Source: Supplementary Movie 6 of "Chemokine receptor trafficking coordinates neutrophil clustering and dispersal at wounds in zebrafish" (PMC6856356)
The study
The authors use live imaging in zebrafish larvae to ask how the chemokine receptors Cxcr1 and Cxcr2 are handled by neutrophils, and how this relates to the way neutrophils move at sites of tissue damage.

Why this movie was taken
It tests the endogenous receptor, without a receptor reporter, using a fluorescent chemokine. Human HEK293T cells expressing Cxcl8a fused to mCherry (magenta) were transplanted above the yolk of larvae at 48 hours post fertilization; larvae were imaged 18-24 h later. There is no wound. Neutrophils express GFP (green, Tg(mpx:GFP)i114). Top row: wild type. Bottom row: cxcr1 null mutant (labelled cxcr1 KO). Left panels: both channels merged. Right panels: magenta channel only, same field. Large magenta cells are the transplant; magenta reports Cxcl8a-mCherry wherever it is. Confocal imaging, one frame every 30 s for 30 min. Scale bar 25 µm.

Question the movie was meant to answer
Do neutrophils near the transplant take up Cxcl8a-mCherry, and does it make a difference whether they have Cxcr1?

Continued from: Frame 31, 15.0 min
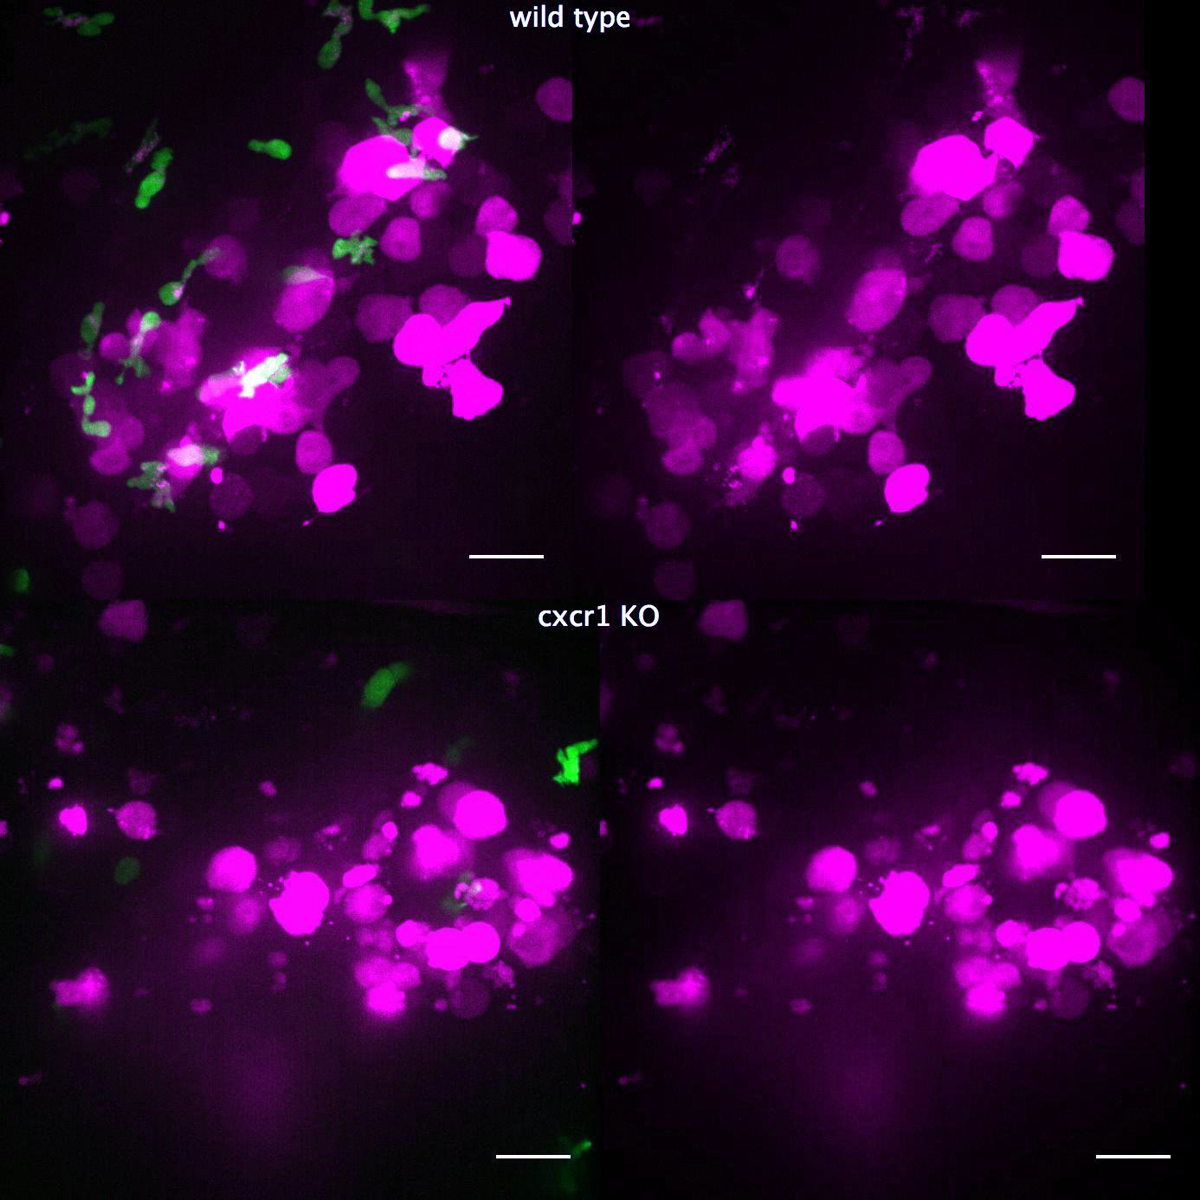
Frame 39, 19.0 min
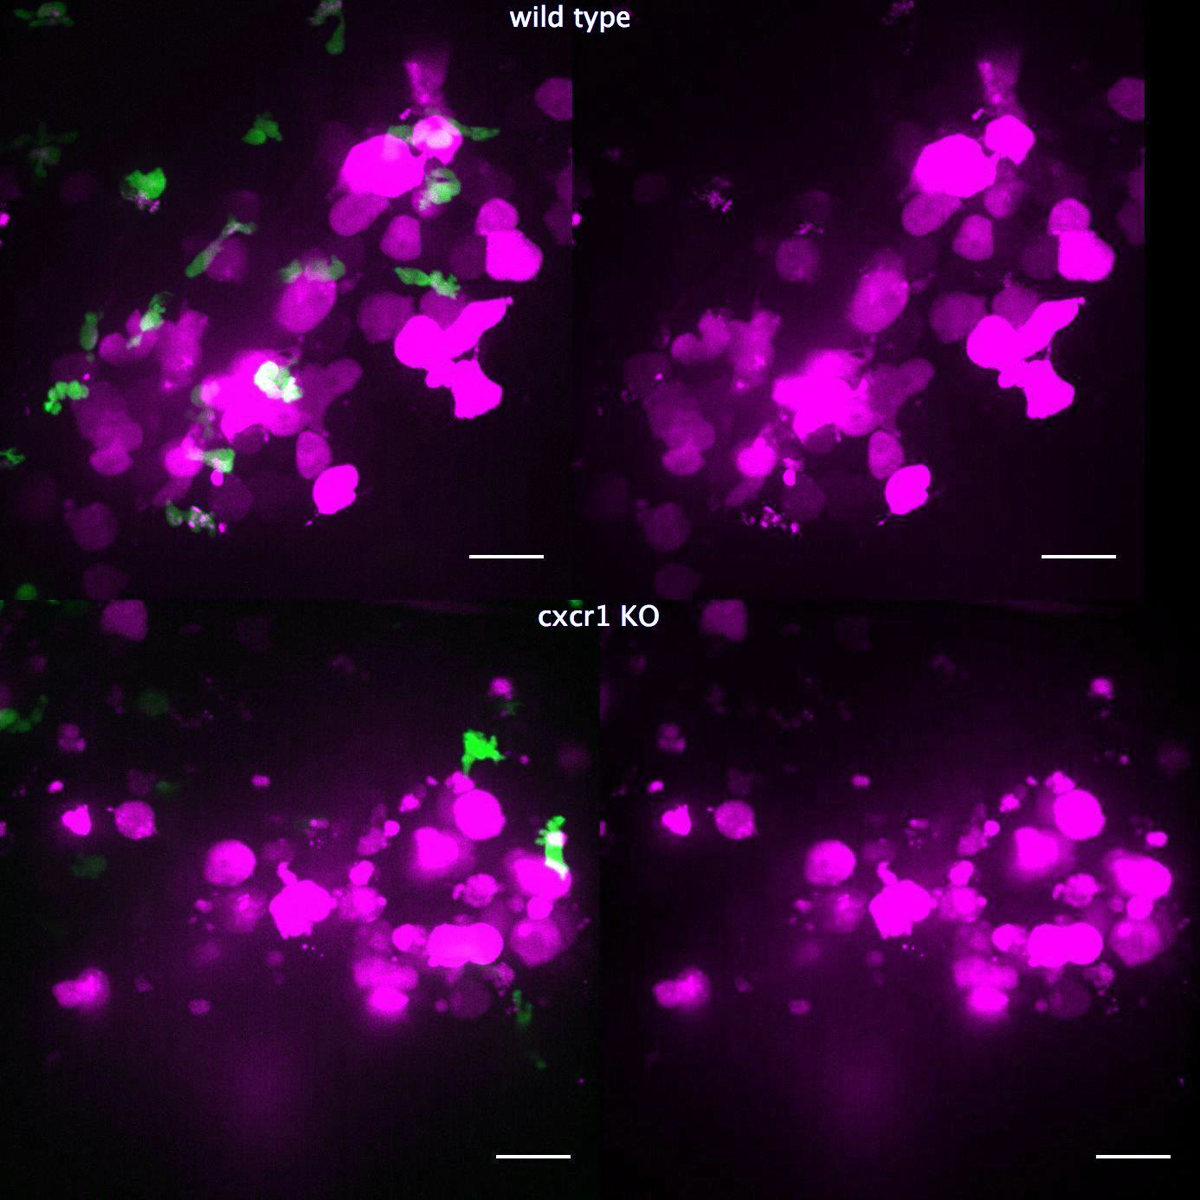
Mutant neutrophils now give the best test so far: with bright GFP, they touch chemokine-making cells and leave without visible cargo. The bright neutrophil that arrived by 14.5 min crawls between source cells, lies over one from 17.5 to 18.5 min, and is clear of it by 19 min with no obvious Cxcl8a-mCherry spots. Its doubly labelled patch stays behind, so brief contact does not load it, although slow or faint uptake could be missed.

The neutrophil on the grainy cluster brightens by 15.5 min, then moves over source cells toward the transplant's outer edge. The cluster remains, so the cell did not carry it off whole; its doubly labelled part at 19 min coincides with mCherry-positive material already there. This cell stays at the source for 4 min, weakening the idea that Cxcr1 loss prevents lingering. A third mutant neutrophil comes into focus at the lower margin by 17.5 min and probes the fragments and touching pair there; its doubly labelled points match those fragments.

In the wild type, one neutrophil pulls out of the lower-edge pair and its spots travel about 19 µm with it, again favouring vesicular cargo. The two cells that met on the lower cluster form a compact patch, but no clear recruitment follows.

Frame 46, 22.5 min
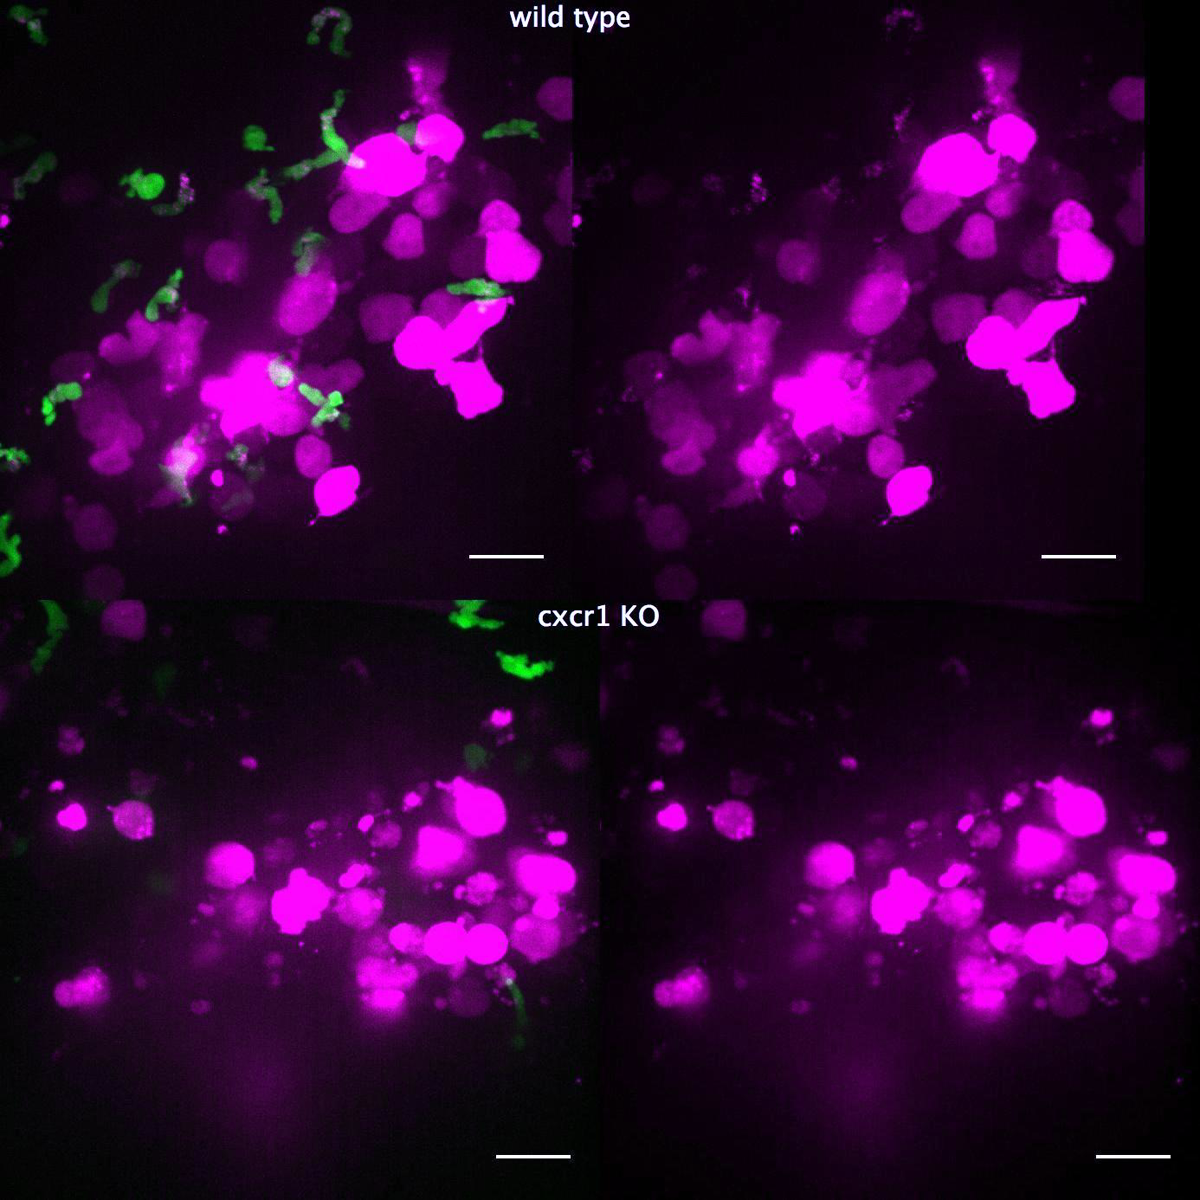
Longer contact still does not visibly load mutant neutrophils. The one that spent at least 4 min at the source crawls off by 20 min with no obvious Cxcl8a-mCherry spots, while the mCherry-positive material it had covered stays behind. The other bright mutant neutrophil moves about 30 µm farther away, passing fragments that stay in place. Both are strongly GFP-positive, which favours impaired uptake over poor detection. At the lower margin, mutant GFP returns to the same fragments at 19.5 to 20 min and again at 22 min, with blurred signal over the touching pair between. One neutrophil may be probing there repeatedly, moving in and out of focus.

Wild-type neutrophils also leave source cells. One stretches off the upper source cells, and another extends from the compact patch with spots in its exposed part, leaving the compact cell in place. The lower-edge neutrophil dims as it passes a faint source cell and emerges about 25 µm away with its spots, as expected for vesicular cargo.

Away from the source, a faint wild-type neutrophil and its bright spots, pressed against a strongly GFP-positive neighbour at 19 min, draw clear of it. The spots therefore belong to the faint cell; the bright one retains only weak mCherry.

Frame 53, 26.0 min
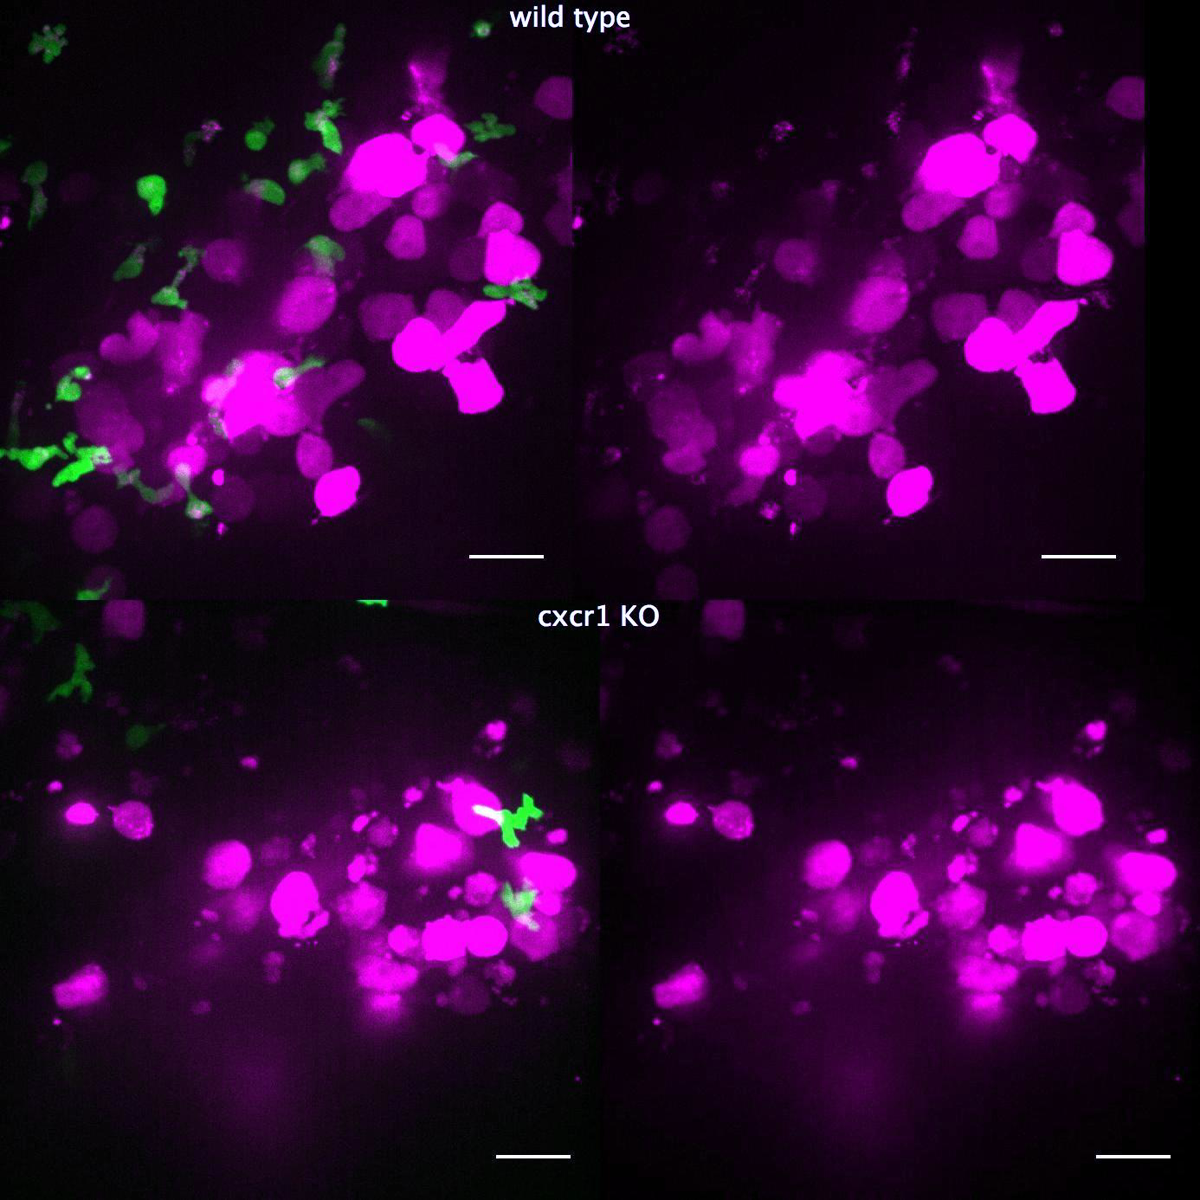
A third strongly GFP-positive mutant neutrophil now passes through the source without visibly loading. It rises into the imaged depth among source cells at 23.5 min, crosses from one to the next, and covers roughly 40 µm before pushing branched protrusions off the far side by 26 min. Those protrusions show no obvious Cxcl8a-mCherry spots; the doubly labelled part still lies over the source cell. Another mutant neutrophil comes back into focus at the lower margin. It is bright and largely exposed at 24 min without obvious spots, then crawls about 40 µm onto source cells, where its contents cannot be judged. Cxcr1-independent motility and contact persist, probably through Cxcr2 or other cues.

In the wild type, the neutrophil that left the compact patch crawls off the lower cluster and fades from view, while the compact cell stays and sends out one extension. The spot-carrying neutrophil from the lower edge now climbs onto the same cluster, about 25 µm, taking its spots with it. Two strongly GFP-positive neutrophils arrive at the transplant's outer edge, one with spots and one with none obvious. The faint neutrophil away from the source carries its bright spots farther from its bright, weakly loaded neighbour. Wild-type neutrophils therefore differ in loading, and GFP brightness does not predict it.

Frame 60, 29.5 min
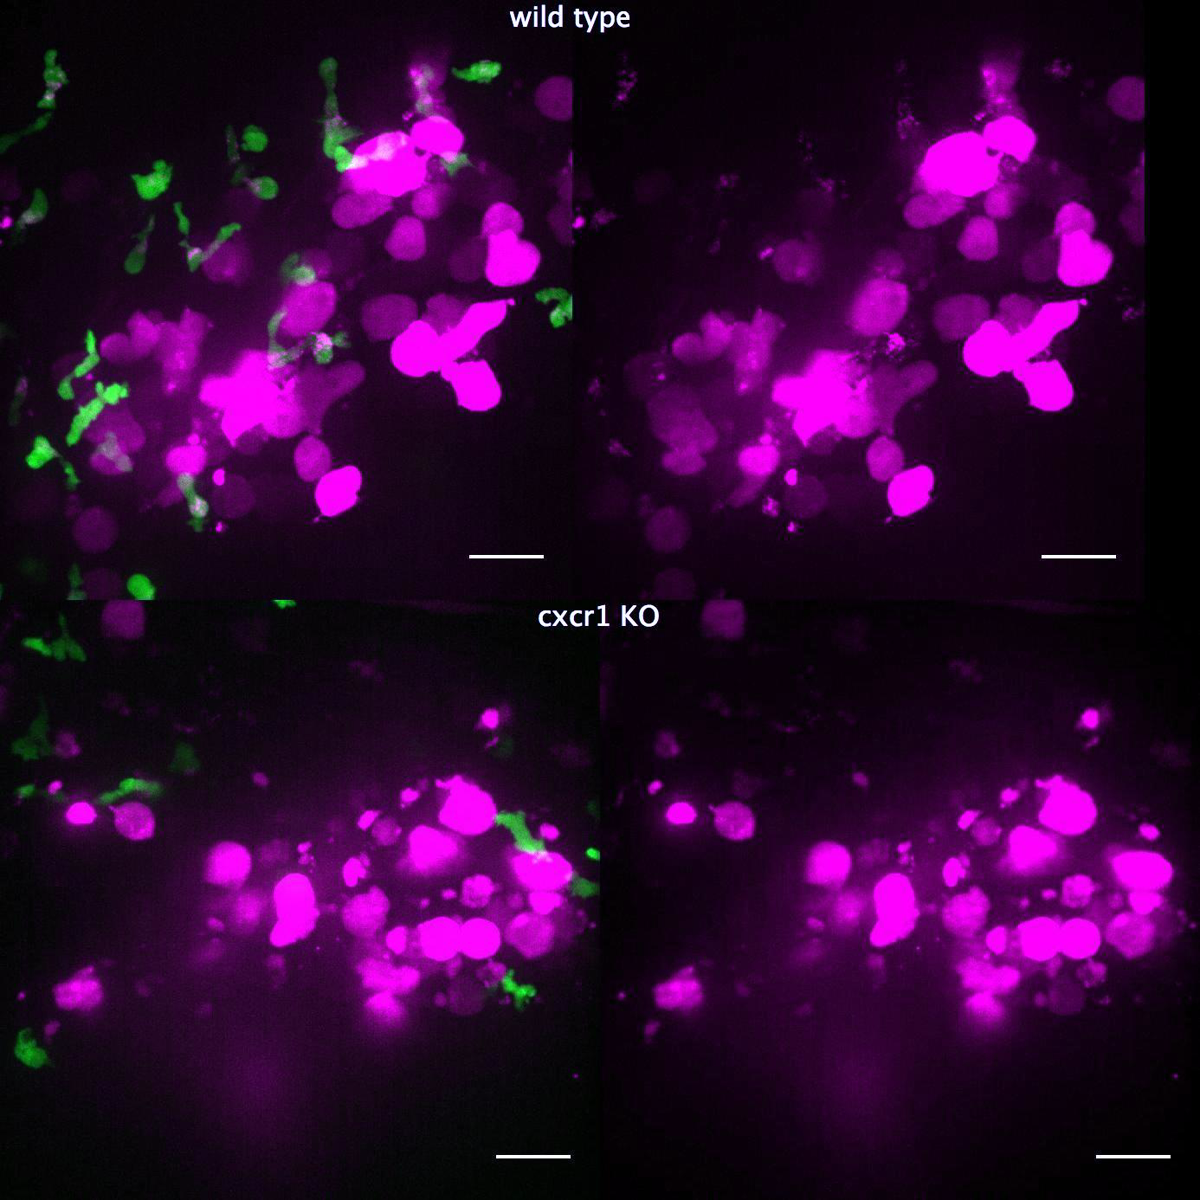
Contact with the source still leaves mutant neutrophils without visible cargo. The strongly GFP-positive one pulls its rear off the source cell by 26.5 min and is fully exposed by 27 min with no obvious Cxcl8a-mCherry spots. It then crawls past the next source cell to the edge of view. The neutrophil that had reached source cells from the lower margin remains over them until 29 min, about 4 min in all. By 29.5 min, a GFP-positive body, probably this cell, stretches off them; its exposed part is also clear.

In the wild type, the spot-carrying neutrophil that climbed onto the lower cluster reaches the compact cell by 27.5 min. By 29 min a neutrophil, probably this one, has moved off into a gap between source cells with a distinct group of spots, where none lay at 26 min. The cargo was therefore probably acquired earlier. The compact cell, in place since the start, is gone by 29.5 min as a neutrophil stretches away from its position. At the upper source cells, a spot-carrying neutrophil extends down to touch a second one, which spreads over them.

Mutants cross plentiful debris too, so engulfment alone poorly explains the difference. Cxcr1 is probably the main route of visible uptake, while Cxcr2 or other cues may sustain movement. One larva per genotype and possible dim cargo limit this.

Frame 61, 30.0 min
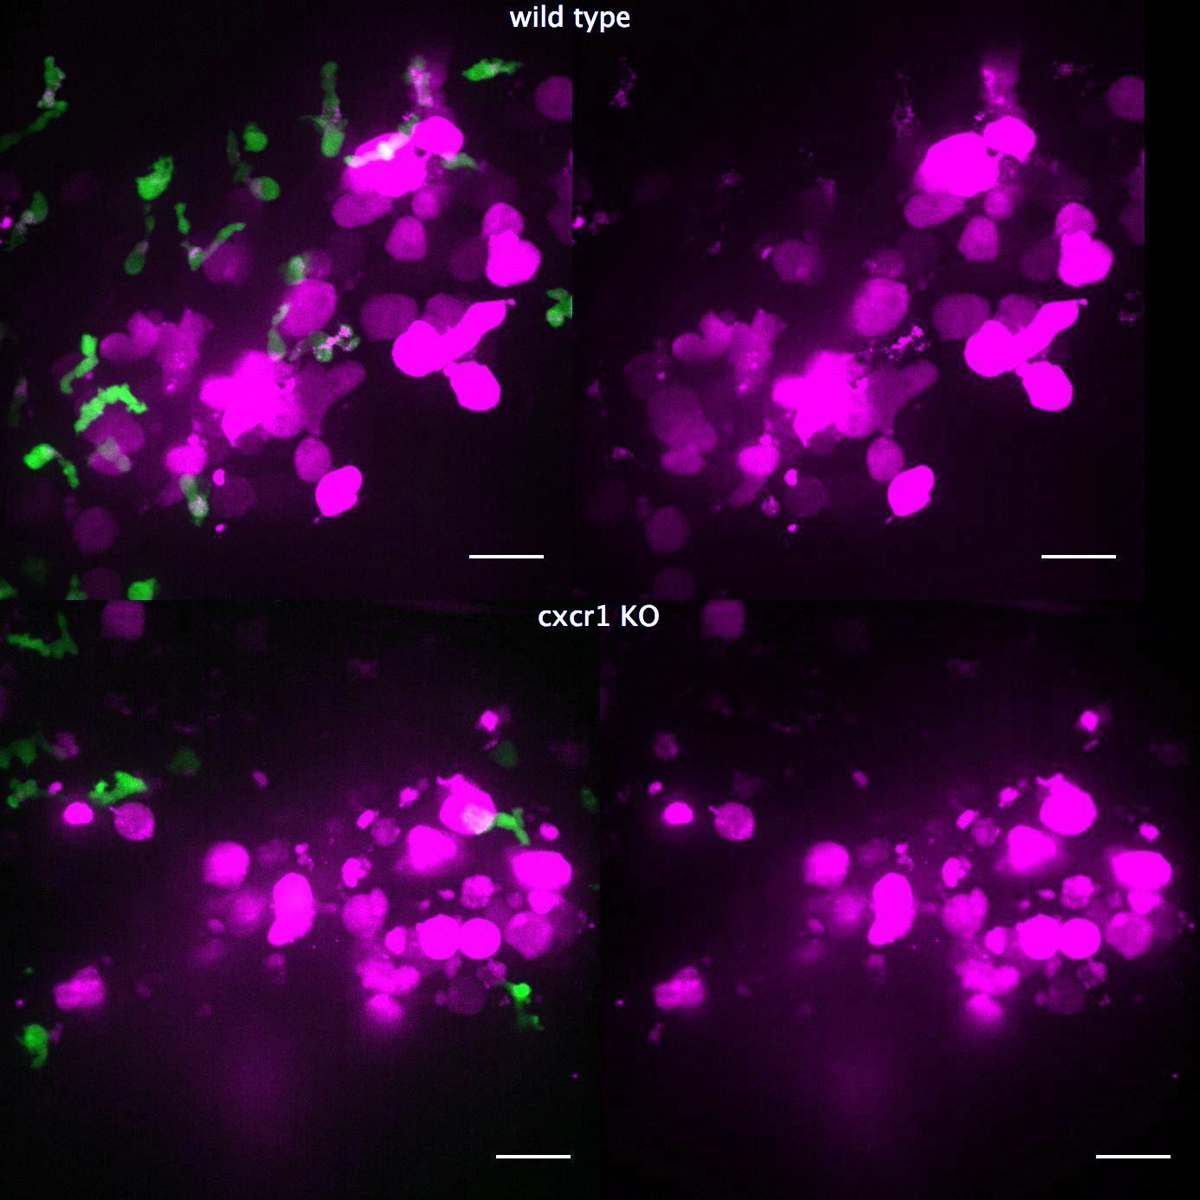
Mutant neutrophils keep patrolling the source without visible loading to the end of the movie. The neutrophil that was stretching off a source cell at 29.5 min has moved about 10 µm in 30 s onto the neighbouring one. Its double labelling has left the first source cell and appears over the second, so it is overlap, and the exposed rear shows no obvious Cxcl8a-mCherry spots.

In the wild type, the neutrophil in the gap between source cells lengthens, and its clustered spots spread into a line along its body, as vesicles carried in a deforming cell would. At the upper source cells, the spreading neutrophil has moved fully onto them and separates from its spot-carrying neighbour, which stays behind with its spots. No neutrophil has returned to the compact cell's place.

Overall, wild-type neutrophils carry Cxcl8a-mCherry and mutants show no clear cargo despite repeated contact, supporting Cxcr1-dependent uptake. Movement clearly persists without Cxcr1, but whether Cxcr2 guides it is untested here.

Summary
Transplanted HEK293T cells supply Cxcl8a-mCherry in unwounded larvae, and neutrophils sense such chemokine through Cxcr1 and Cxcr2. Both human receptors internalise after binding CXCL8, mainly through clathrin and dynamin (PMC6321254), so chemokine can enter the cell with its receptor.

Wild-type neutrophils already surround the source at 0 min, and several carry clustered spots, so loading probably began before filming. The spots travel with their cells at the transplant's lower edge (7-22.5 min), up onto the lower source cluster (to 26 min), and along a lengthening neutrophil between source cells (29-30 min). This favours vesicular cargo over matrix-bound chemokine. Some cargo is probably debris: a round body about 3 µm across leaves with a dim GFP-positive cell (5-7 min). The movie does not clearly capture a first uptake event; the nearest candidate, at 0-1.5 min, is hidden by overlap.

Mutant neutrophils also crawl, branch and touch source cells. They reach source cells by 1.5 min, and strongly GFP-positive ones leave without obvious spots at 19, 20 and 27 min. Their double labelling stays over source material as they move off, so it reflects overlap. Most visits are transient in both genotypes, but two mutants each stay about 4 min and one compact wild-type neutrophil about 29 min. Motility and source contact therefore persist without Cxcr1, perhaps through Cxcr2 or other cues.

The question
The movie answers partly. Many wild-type neutrophils near the transplant carry Cxcl8a-mCherry, most readably away from source cells (0, 7, 29 and 30 min). Among sightings clear of source cells, about three quarters of wild-type and one fifth of mutant ones contain spots, and most of the mutant ones overlap fragments. Mutant neutrophils show no clear cargo, even when bright with GFP and exposed after contact (19, 20, 27 and 30 min). The difference supports Cxcr1 as the main route of visible uptake. Mutants crossed plentiful debris without visible loading, so engulfment alone explains it poorly. Limits are one larva per genotype, fewer scorable mutant neutrophils, one mutant cell with doubtful faint spots (4.5-5.5 min), unknown earlier exposure, and overlap with source cells. The movie does not show which compartment holds the chemokine or whether Cxcr2 contributes.

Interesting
Wild-type neighbours differ in cargo: from 19.5 to 26 min a faint neutrophil carries bright spots away from a brighter one that holds only weak mCherry. Exposure history, Cxcr1 level or degradation rate could explain this. I am confident of the difference, not its cause. Photoconverting neutrophils at the source and tracking their cargo, with Cxcr1 levels measured, would test it.

One mCherry-positive fragment in the mutant travels about 45 µm by 11 min without neutrophil GFP, changing shape and outrunning a nearby fragment. A macrophage is probably carrying transplant debris, since passive drift would not single it out; confidence is moderate. A macrophage reporter would test this.

Mutant neutrophils repeatedly visit the source, but only two or three GFP-positive bodies are usually visible in their field, against nearly twenty in the wild type. Cxcr1 could promote accumulation, or Cxcr2 could support approach without retention. Confidence is low, because numbers and imaged depth vary between larvae. Counting tracks, dwell times and directional bias across many larvae, including cxcr2 and double mutants and chemokine-free transplants, would test this.

